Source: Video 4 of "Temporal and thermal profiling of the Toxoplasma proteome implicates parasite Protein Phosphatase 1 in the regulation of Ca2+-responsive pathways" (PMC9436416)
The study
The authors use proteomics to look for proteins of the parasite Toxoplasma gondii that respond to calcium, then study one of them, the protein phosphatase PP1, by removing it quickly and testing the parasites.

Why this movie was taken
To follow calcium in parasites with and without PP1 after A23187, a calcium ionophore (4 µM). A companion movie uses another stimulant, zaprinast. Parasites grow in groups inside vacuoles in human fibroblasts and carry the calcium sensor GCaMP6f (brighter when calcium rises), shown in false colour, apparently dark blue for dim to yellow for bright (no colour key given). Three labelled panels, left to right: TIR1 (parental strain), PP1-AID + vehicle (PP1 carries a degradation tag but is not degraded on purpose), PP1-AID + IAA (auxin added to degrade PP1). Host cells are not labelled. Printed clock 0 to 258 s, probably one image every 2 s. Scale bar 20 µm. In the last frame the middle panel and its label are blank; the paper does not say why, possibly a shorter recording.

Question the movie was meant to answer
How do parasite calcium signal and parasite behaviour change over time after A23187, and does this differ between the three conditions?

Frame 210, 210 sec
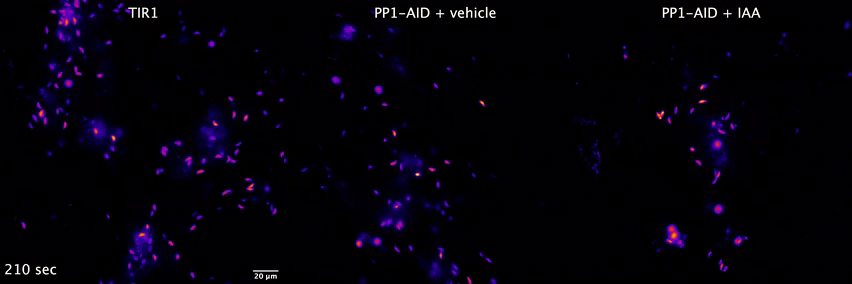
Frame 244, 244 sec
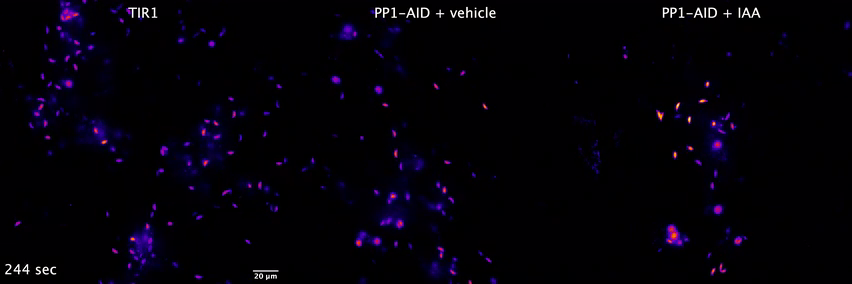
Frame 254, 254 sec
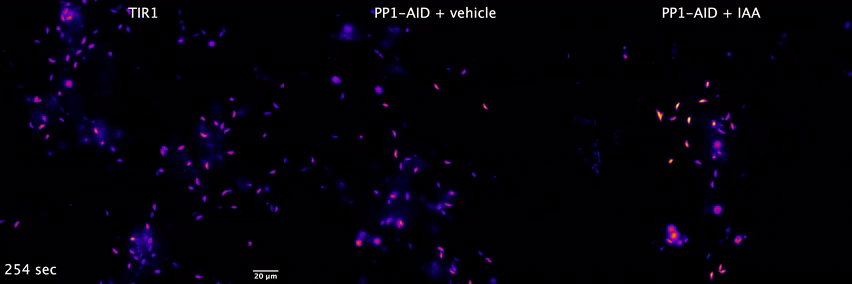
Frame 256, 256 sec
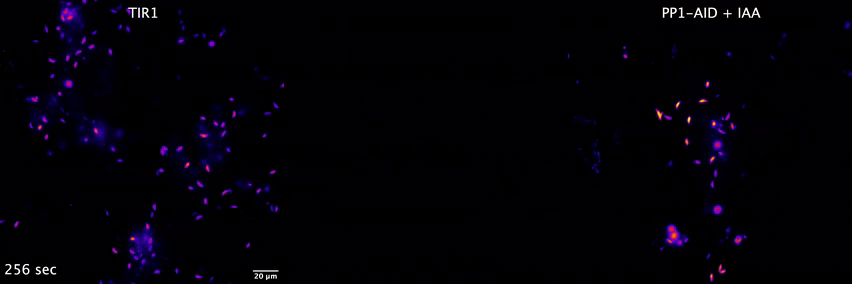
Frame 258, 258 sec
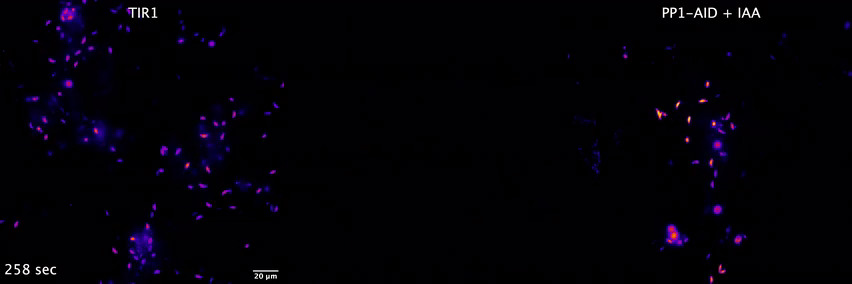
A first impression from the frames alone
A late, sustained second calcium rise spreads among already separated parasites given auxin. Seen: after partial dimming by about 176 s, two or three outermost parasites and an upper pair brighten from about 192-198 s. Parasites lying between them follow at about 222-240 s. Most stay near-maximal to the end with little travel, and TIR1 and vehicle show no comparable group return. Inference: separated parasites cannot share cytoplasm, so common medium, store refilling and renewed entry, or slowed calcium clearance after PP1 loss are candidates. Failing membranes in stressed parasites could look the same. The recruitment order might be a local signal or simple chance.

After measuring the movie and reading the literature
Freed parasites brighten again late, in all panels
After leaving their host cells, a few Toxoplasma parasites (6 of 37 followed) in the PP1-depleted panel brighten a second time on a calcium sensor, but so do 6 of 36 and 6 of 61 in the two control panels by a similar fold, so an effect of losing PP1 is not shown.

Toxoplasma parasites leave the host on a burst of calcium, which then falls. The first reader noticed that in the PP1-depleted panel a few freed parasites brighten again. That is real: the panel's upper brightness falls to about 180 s and climbs by 230 s while both controls keep falling. Six parasites rise, with half-times of 188 to 226 s. Integrated light rises in all six, and three intact vacuoles stay flat or dim, so focus and display scaling are poor explanations.

The tests that the interpretation needs either went against it or cannot be run here. First, controls show late returns too. With one rule for every panel, 6 of 37 PP1-depleted, 6 of 36 vehicle and 6 of 61 parental tracks re-brighten, with overlapping fold. Vehicle contains parasites that climb slowly to a plateau, and one that turns nearly white while circling. Against my reading, the very largest rises favour the depleted panel: 6 of 47 exceed 100 units, against 2 of 77 (p 0.052) and 3 of 128 (p 0.012). At lower cut-offs the difference vanishes. Backtracking leads four of the six to one upper vacuole; one is uncertain and one track breaks. That vacuole had already saturated at its first peak. Siblings are not independent, so these p values overstate the evidence.

Second, no spread is shown. Nearby parasites were no closer in time than distant ones (p 0.67). But the same test found only 17 of 30 perfect simulated waves, so order is undecided, not disproved.

Third, the one other calcium movie does not repeat it, 0 of 1, but its depleted parasites leave late and are followed only briefly.

The source paper follows vacuoles only before egress and calls ionophore calcium unperturbed without PP1. Egress curves in figure 5 overlap. Its Fura-2 data show lower entry and resting calcium after PP1 loss, which does not favour stronger re-entry; clearance in freed parasites is untested. The nearest paper opened, PMC8683080, reports calcium fluctuation in gliding extracellular bradyzoites and cites it in tachyzoites. What remains new is only the size of six late rises in one field.

The best reading is ordinary post-egress variation in ionophore and 2 mM calcium, strong by chance in one largely sibling group. Overload in stressed parasites and a PP1 effect on clearance stay open. Replicate fields, a ratiometric sensor and a viability dye would decide.

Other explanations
1. PP1 loss slows clearance or alters re-entry, giving a larger second rise (about 15%). FOR: amplitude at the top cut-off (6/47 against 2/77, p 0.052, and 3/128, p 0.012). AGAINST: fold and frequency match vehicle; one field, mostly one vacuole; paper finds lower Ca2+ entry and resting Ca2+ after PP1 loss, though it does not test clearance after egress; no return in Video 3 IAA (weak). 
2. Calcium overload or failing membranes (about 15%). FOR: slow rise to plateau and low travel afterwards (0-0.9 px per 2 s). AGAINST: one still travelled 10.8 px and no sudden loss of sensor by 258 s; no viability dye, so open. 
3. A local signal between parasites (about 2%). No order found (p 0.67), but the test detected only 17/30 of ideal simulated waves, so this is not excluded. 
4. Focus, tilt or tracking artefact (about 3% for the IAA six; likelier for some dim control tracks, which would lower the control counts). AGAINST: integrated light rises and intact vacuoles do not.
Auxin alone: figure 7 labels the parental condition TIR1 + IAA, the movie says only TIR1, so whether auxin is controlled for in this panel is uncertain.

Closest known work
NEAREST OPENED: PMC8683080: says oscillating Ca2+ was described in gliding tachyzoites (citing Lovett and Sibley 2003) and shows GCaMP6f fluctuations in gliding extracellular bradyzoites. Same: single free parasites change calcium independently. Differs: no PP1, bradyzoites, no late plateau after egress. 
PMC12611264 (opened): cites Ca2+ oscillations in motile parasites with dyes and genetic sensors (Borges-Pereira 2015, which I could not open). No PP1. 
PMC4850295 (opened): asynchronous multiple fluxes over minutes after Enh1, similar in extracellular parasites (data not shown). Other compound. 
PMC9624417 (opened): A23187 gives a gradual rise, but in cytochalasin-held parasites for 70 s. 
PMC8216714, PMC11934331 (opened): background only. 
PMC7363832, PMC11731718 (search hits only): PP1 in Plasmodium egress. 
LEFT AS NEW: only that, in one field, six PP1-depleted-panel parasites reached unusually high absolute second rises 70-115 s after egress; not a new kind of event.

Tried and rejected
Luminance as intensity: it compresses mid-range false colour, so counts were redone with a red+green index resembling ImageJ Fire; the match is approximate. Loose tracking gave more control rises, some from dim, moving or merged spots; main counts use tracks present from about 180 s to near the end, and were not each checked by eye. Held to the end among rises >60: IAA 7/8, vehicle 7/9, TIR1 9/18, but only 2 IAA cases peaked 14 s or more before the end, so 'sustained' is partly cut off by the movie. Against my reading: >100-unit rises favour IAA (p 0.052 and 0.012). The spread test was given simulated waves and had poor power. My earlier wording that most risers came from one vacuole is now measured: four of six.

